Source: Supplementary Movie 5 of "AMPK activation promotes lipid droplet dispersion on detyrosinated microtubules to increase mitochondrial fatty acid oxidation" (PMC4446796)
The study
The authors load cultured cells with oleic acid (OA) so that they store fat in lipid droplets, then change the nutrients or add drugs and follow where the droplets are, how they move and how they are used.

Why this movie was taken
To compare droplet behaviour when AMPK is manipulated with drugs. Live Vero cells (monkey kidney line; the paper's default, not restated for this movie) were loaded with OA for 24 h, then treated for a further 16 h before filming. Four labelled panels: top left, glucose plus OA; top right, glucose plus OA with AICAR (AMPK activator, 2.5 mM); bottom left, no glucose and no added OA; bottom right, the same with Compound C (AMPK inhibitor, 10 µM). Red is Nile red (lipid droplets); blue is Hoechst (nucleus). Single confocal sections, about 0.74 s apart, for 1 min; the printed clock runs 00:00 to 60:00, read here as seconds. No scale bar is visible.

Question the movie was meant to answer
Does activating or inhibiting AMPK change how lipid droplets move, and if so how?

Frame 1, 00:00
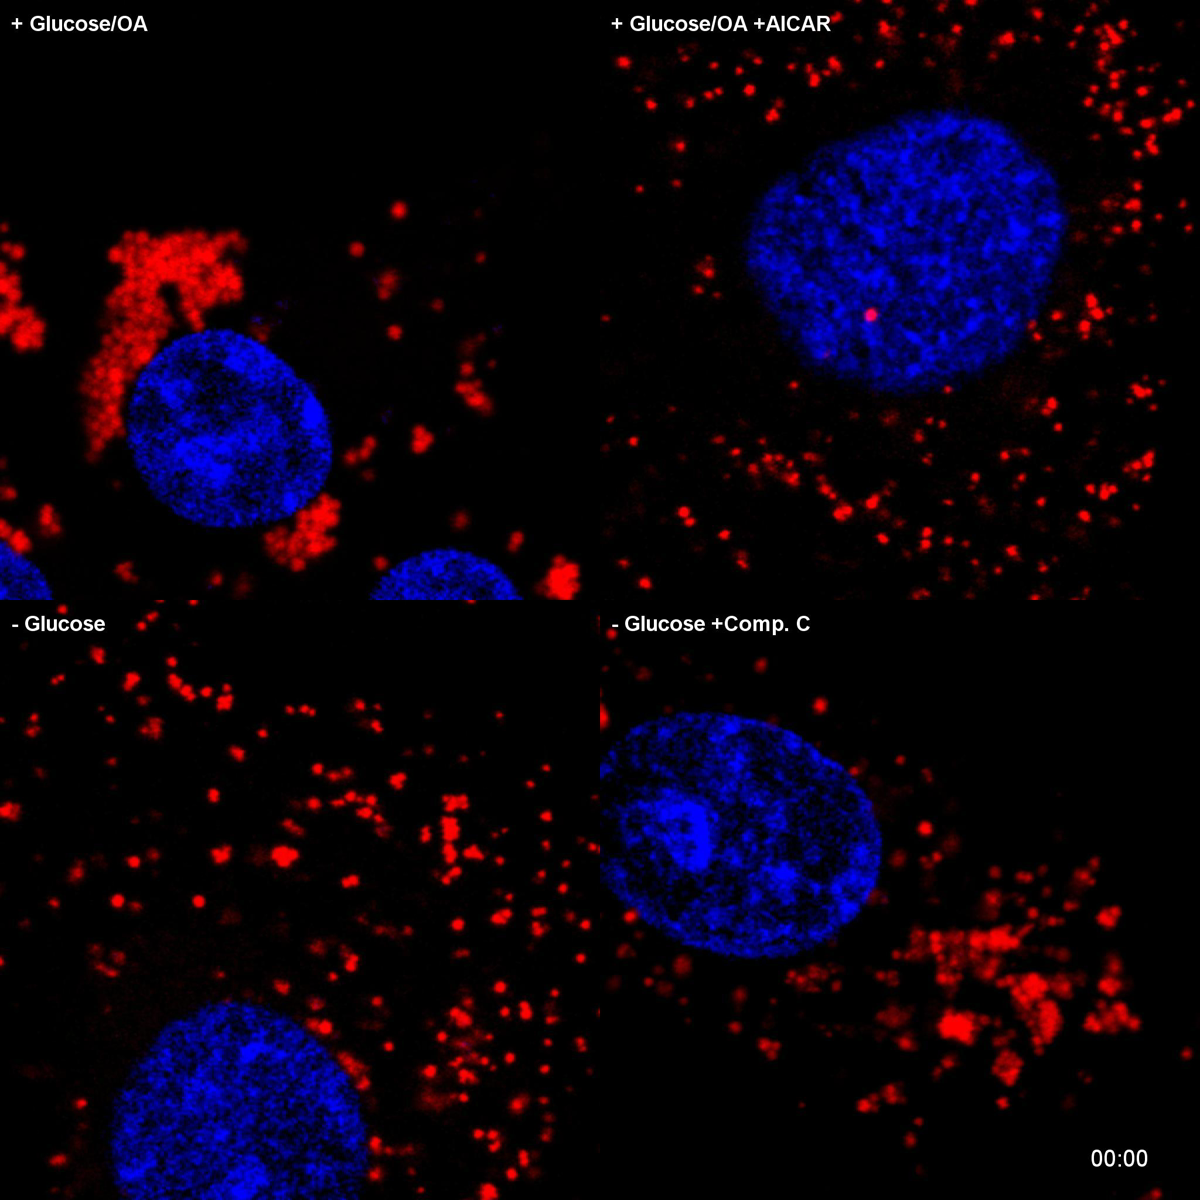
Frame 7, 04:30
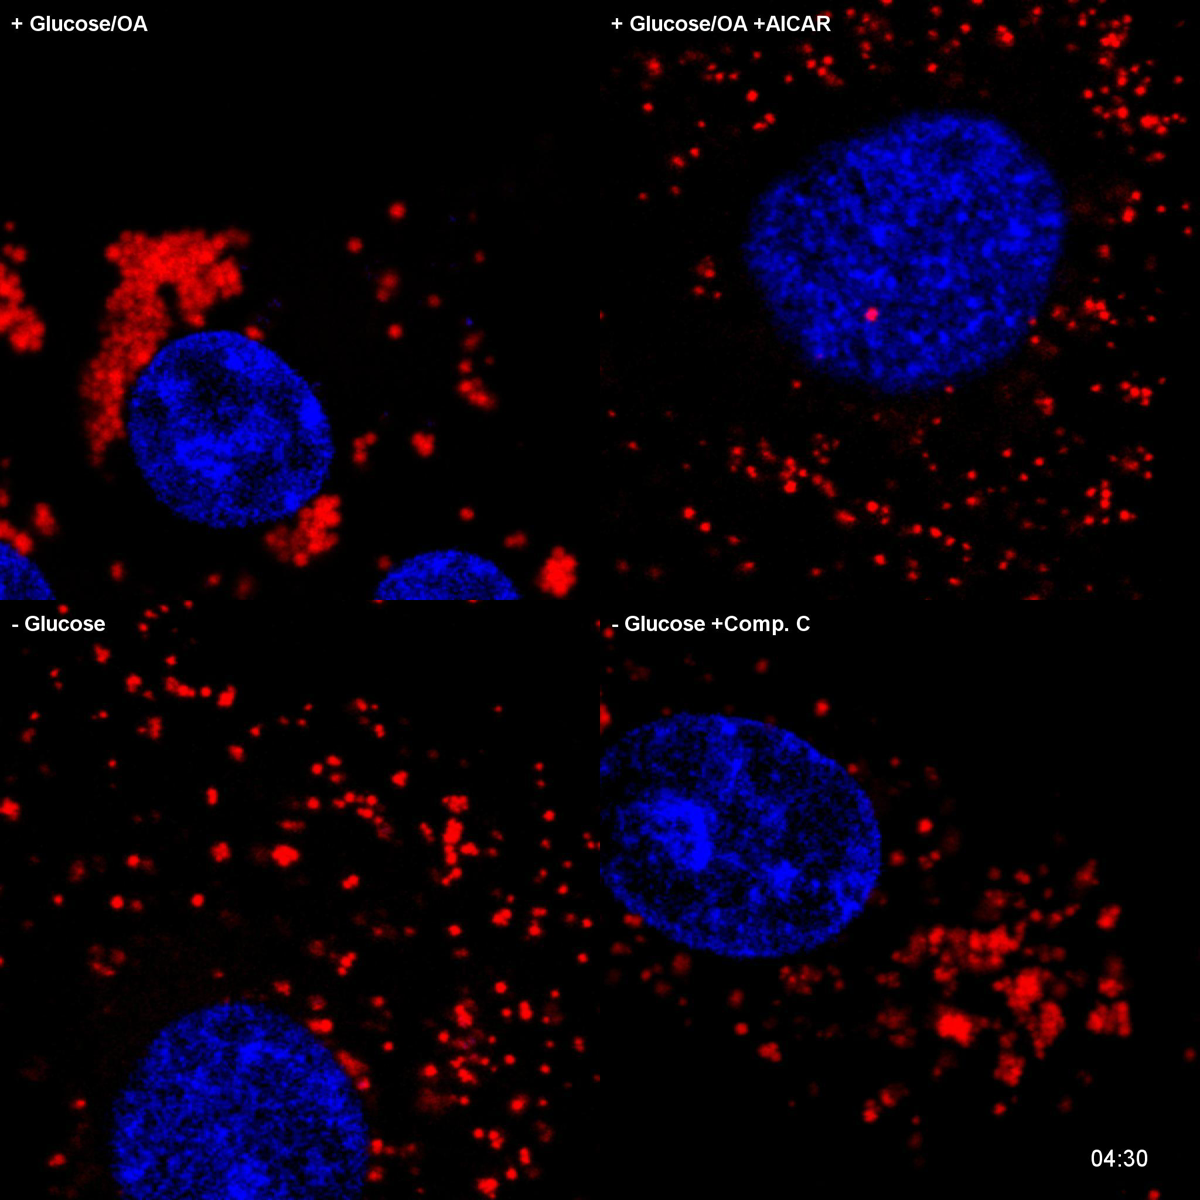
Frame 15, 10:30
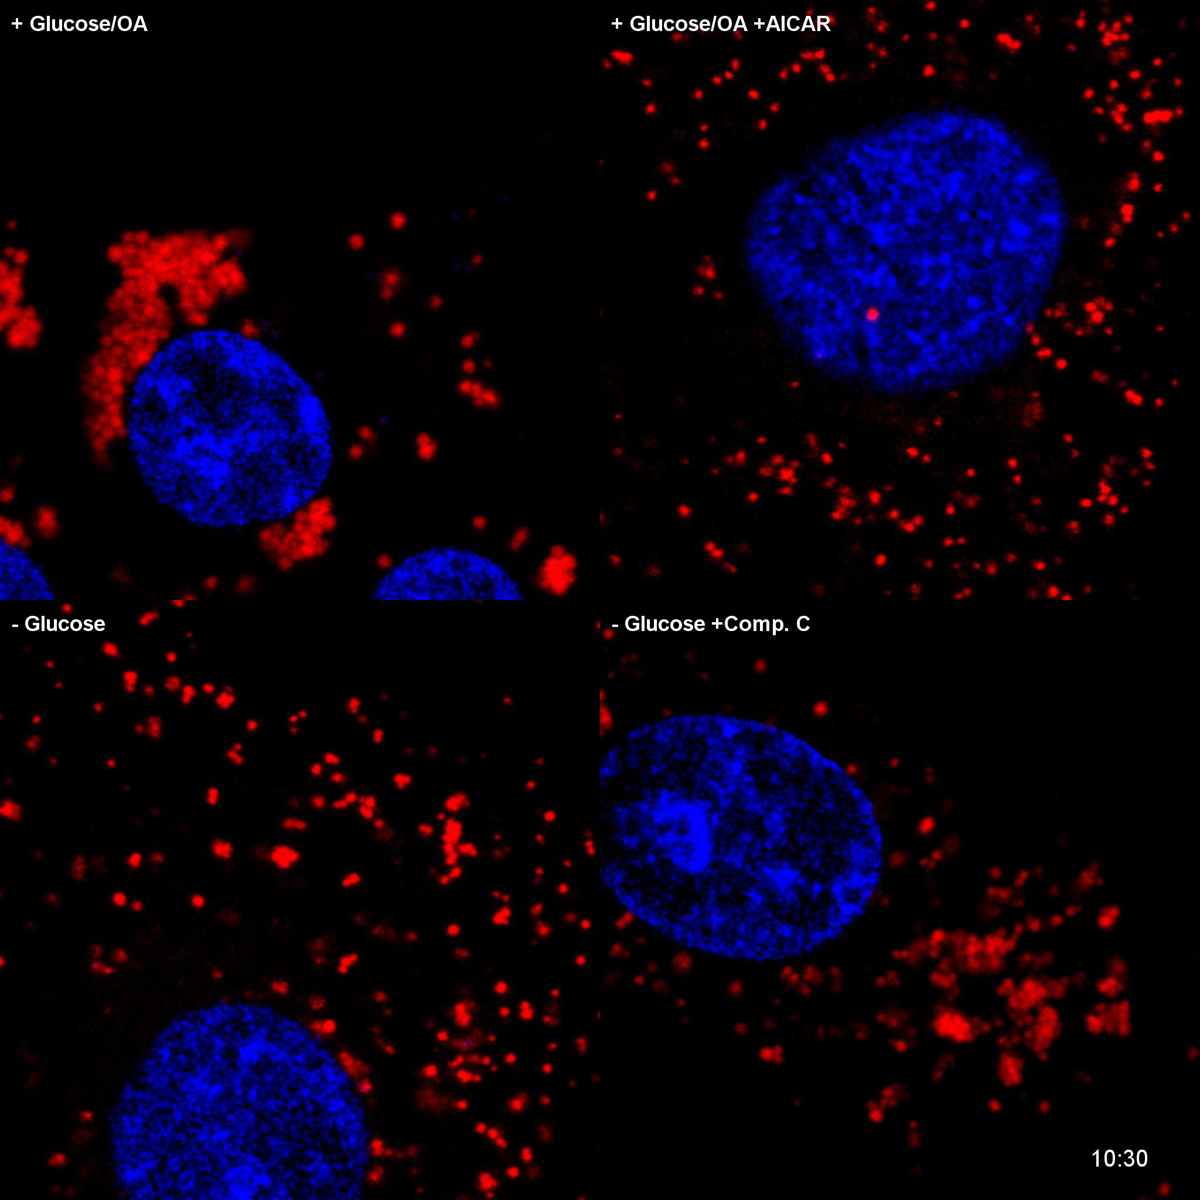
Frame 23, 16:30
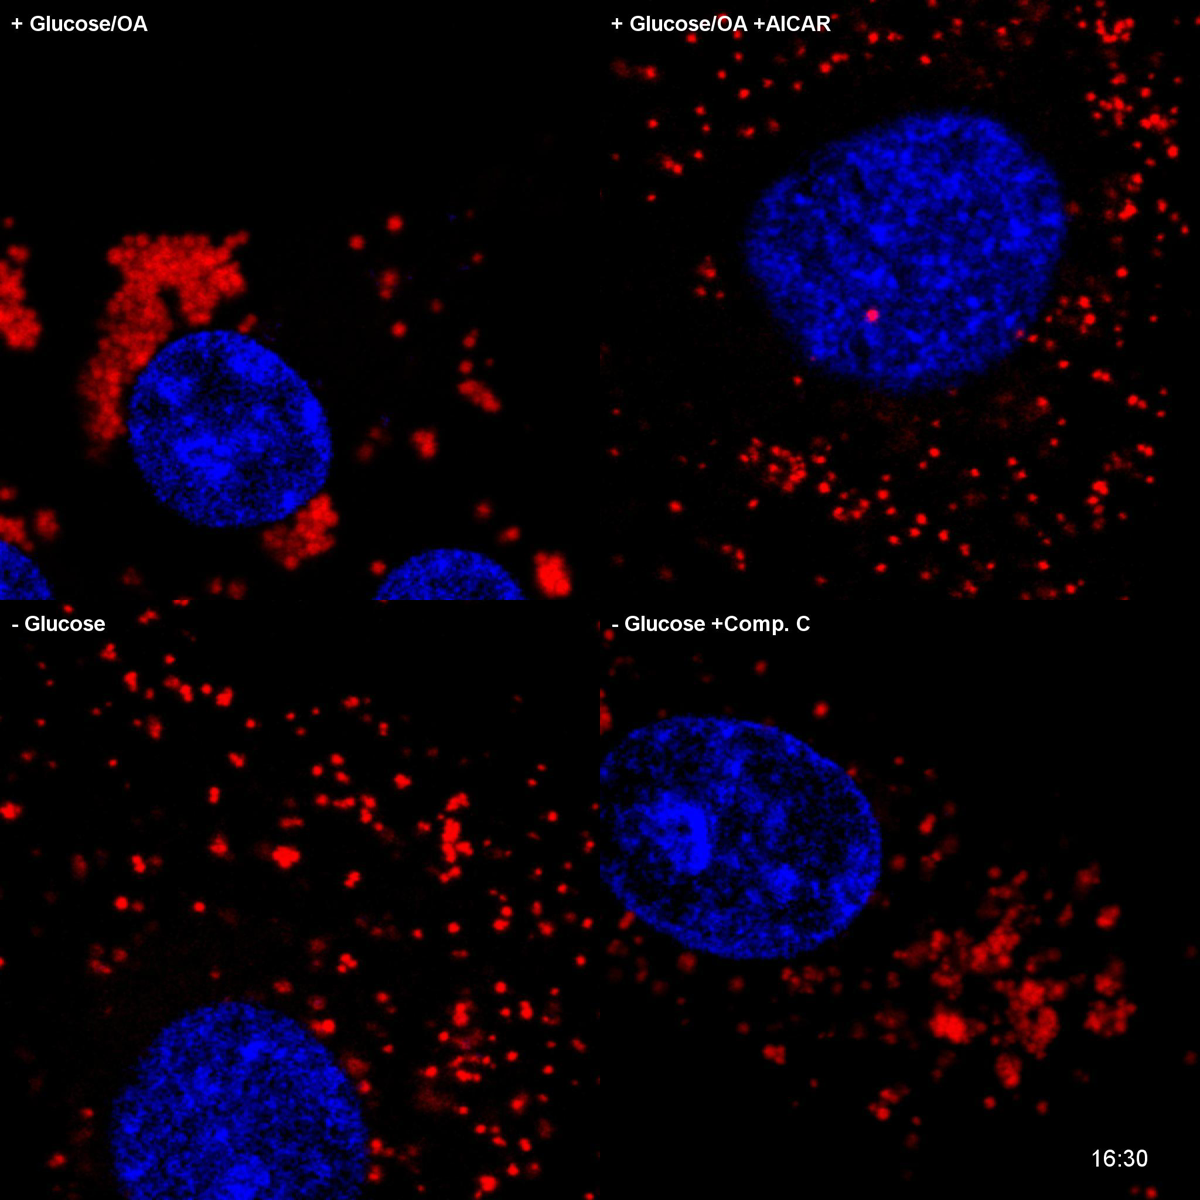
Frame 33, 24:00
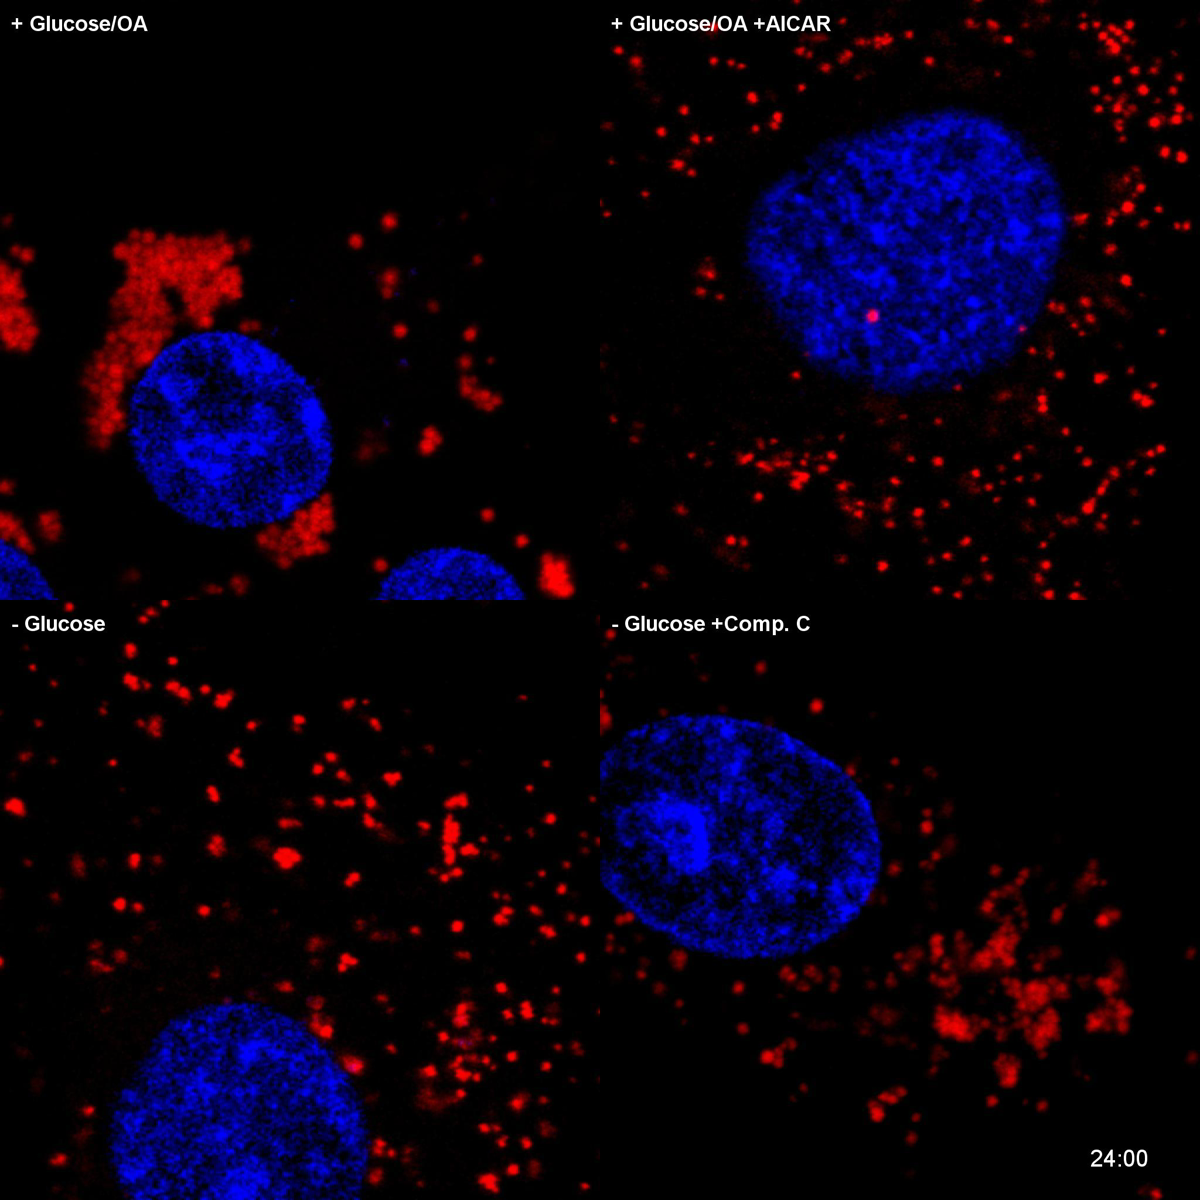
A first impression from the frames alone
Dispersed arrangement and high droplet mobility come apart: AICAR droplets mix fast, starved droplets are equally dispersed but mostly hold position. Seen: both cells have mostly single droplets spread through the cytoplasm. The AICAR cell loses its local pattern within seconds, while most starved-cell droplets stay recognisable for the full minute. Known: glucose lack and AICAR are both expected to activate AMPK. Inference: dispersion alone does not require sustained mobility. AICAR may exceed the AMPK level reached in starvation, act off-target (ZMP), or free droplets from tethers that starvation keeps or builds, for example to mitochondria. The AICAR droplets look smaller and sit in a medium with OA, so size and new droplet formation are alternative causes.

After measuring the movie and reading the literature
AICAR makes nearly all fat droplets jiggle
In one AICAR-treated cell almost every trackable fat droplet shifts visibly within a second (343 of 366 tracks), while in one sugar-starved cell with similarly scattered droplets most stay nearly in place (22 of 216 tracks move that much), so being scattered and being mobile are not the same thing; why they differ is untested.

One AICAR cell and one starved cell are compared, and the cause of their difference cannot be tested in these movies. The difference itself is clear.

Fat droplets gather beside the nucleus in well-fed cells and spread out when glucose is removed or AICAR is given. The first reader noticed that two cells with scattered droplets behave differently in time. In the AICAR cell the pattern has largely changed after one 0.74 s frame (correlation 0.58); the starved cell keeps 0.59 after 60 frames. Of the AICAR tracks, 343 of 366 have a median step above 2.5 px, against 22 of 216 starved tracks. The gap survives matching for apparent size, restriction to isolated droplets, and measurement without linking. The nucleus and a droplet over it are still.

Two phrases need softening. 'Equally dispersed': the starved cell keeps 25% of droplet area in large blobs, AICAR 8%, fed 90%. 'Hold position': starved droplets do creep, and about one track in ten is mobile.

AICAR droplets mostly jiggle. Their steps tend to reverse (-0.28 in isolated droplets), their spread grows slower than free diffusion, and neighbours move nearly independently. Starved droplets reverse too (-0.17), so the difference is mainly amplitude. A small directed population could be hidden: my run test did not detect injected runs.

The paper already holds most of the comparison: about 48% mobile with AICAR (Fig. 5f) v 12-15% starved (Fig. 2d; Supp. Fig. 6c), with about 30% and 28% of cells disperse at 16 h (Figs 5c, 2c). At 8 h AICAR gives only about 14% disperse (Fig. 6d). Fig. 2 also separates mobility from dispersion in unloaded cells. The passages read do not join these numbers and call the motion directional. 

Stronger AMPK activation, an AMPK-independent AICAR effect, changed microtubules (Fig. 6a,e) and looser confinement all remain open; neither P-AMPK blot seen has an AICAR lane. Starvation tethers are a weak main cause, since fed and Compound C droplets also step little. Undirected droplet motion is known in a fungus and anti-persistent motion in starved cells; I found no report of AICAR raising it.

To decide: track size-matched droplets in many cells with AICAR, a direct AMPK activator and starvation, in normal and AMPK-null cells, with and without nocodazole. If AMPK-null cells keep the jiggle, AMPK is not its cause.

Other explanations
1. Cell-to-cell variation. For: 1 cell each. Against: paper's bars, about 48% mobile of 1,724 droplets with AICAR v 12-15% starved. 0.15.
2. Droplet size. For: AICAR droplets look smaller (blob area 75 v 116 px), and smallest starved droplets step more (1.5 v 1.0 px). Against: about 3-4-fold gap in each matched bin. Apparent size near the resolution limit is a weak match. 0.07.
3. Magnification. For: larger nucleus in the AICAR panel (320x270 px v a cropped 264x208), no scale bar. Against: such a scale change cannot give a threefold or larger step. 0.03.
4. Wrong frame interval or registration. Against: still nucleus and static droplet. 0.04.
5. AMPK-independent AICAR/ZMP action or altered cytoplasm. For: 2.5 mM for 16 h; such effects known in other cells (abstracts only); no P-AMPK lane with AICAR in Figs 5a or 6f. Against: metformin also disperses droplets (Fig. 5d,e), but its mobility was not filmed. 0.35, open.
6. Changed microtubules. For: AICAR remodels and raises detyrosinated tubulin (Fig. 6a,e) and parthenolide reduces AICAR dispersion (Fig. 6c,d). Against: starvation is reported to give the same kind of array yet small steps; fixed cells, motion not measured. 0.3.
7. Starvation tethers, e.g. mitochondria (about 16% of droplets, Fig. 2l). Against: a minority, and fed and Compound C droplets have small steps too. 0.15 as main cause.
8. Linking errors produce the anti-correlation. Simulations gave only -0.04 to -0.09 without runs, and it is stronger in isolated droplets. 0.12. The mobility difference does not depend on linking.

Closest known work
Nearest: PMC4446796 (source, opened): same conditions and population bars; leaves only the direct AICAR-starvation comparison and the largely undirected character of the motion as new.
PMC10582609 (opened passages): tracked starved droplets alternate between confined and microtubule-driven states, sub-diffusive, negative velocity autocorrelation, more active than fed. Same: confined anti-persistent motion. Differs: no passage on AICAR or AMPK returned.
PMC6468040 (opened passages): AICAR, 2DG and starvation disperse droplets via AMPK and PLIN3. Differs: arrangement, not motion, in what I read.
PMC4895713 (opened passages): in a fungus about 95% of droplets and peroxisomes move diffusively; for peroxisomes this needs ATP and microtubules. Differs: organism, no AMPK.
PMC9996311 (abstract only): glucose starvation raises diffusivity of μNS particles, lowers mRNPs; not droplets.

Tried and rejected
Drift, duplicate frames, wrong interval: rejected or unlikely. Movie 1 as a starved replicate: same clip. Collective flow: rejected at AICAR. Size: gap persists. Linking artefact: weakened by isolated droplets. Straight-run counting: not sensitive at AICAR step sizes, so not used as proof. Movies 2 and 3 only viewed; Movie 4 (2 h) used as slow-interval reference.

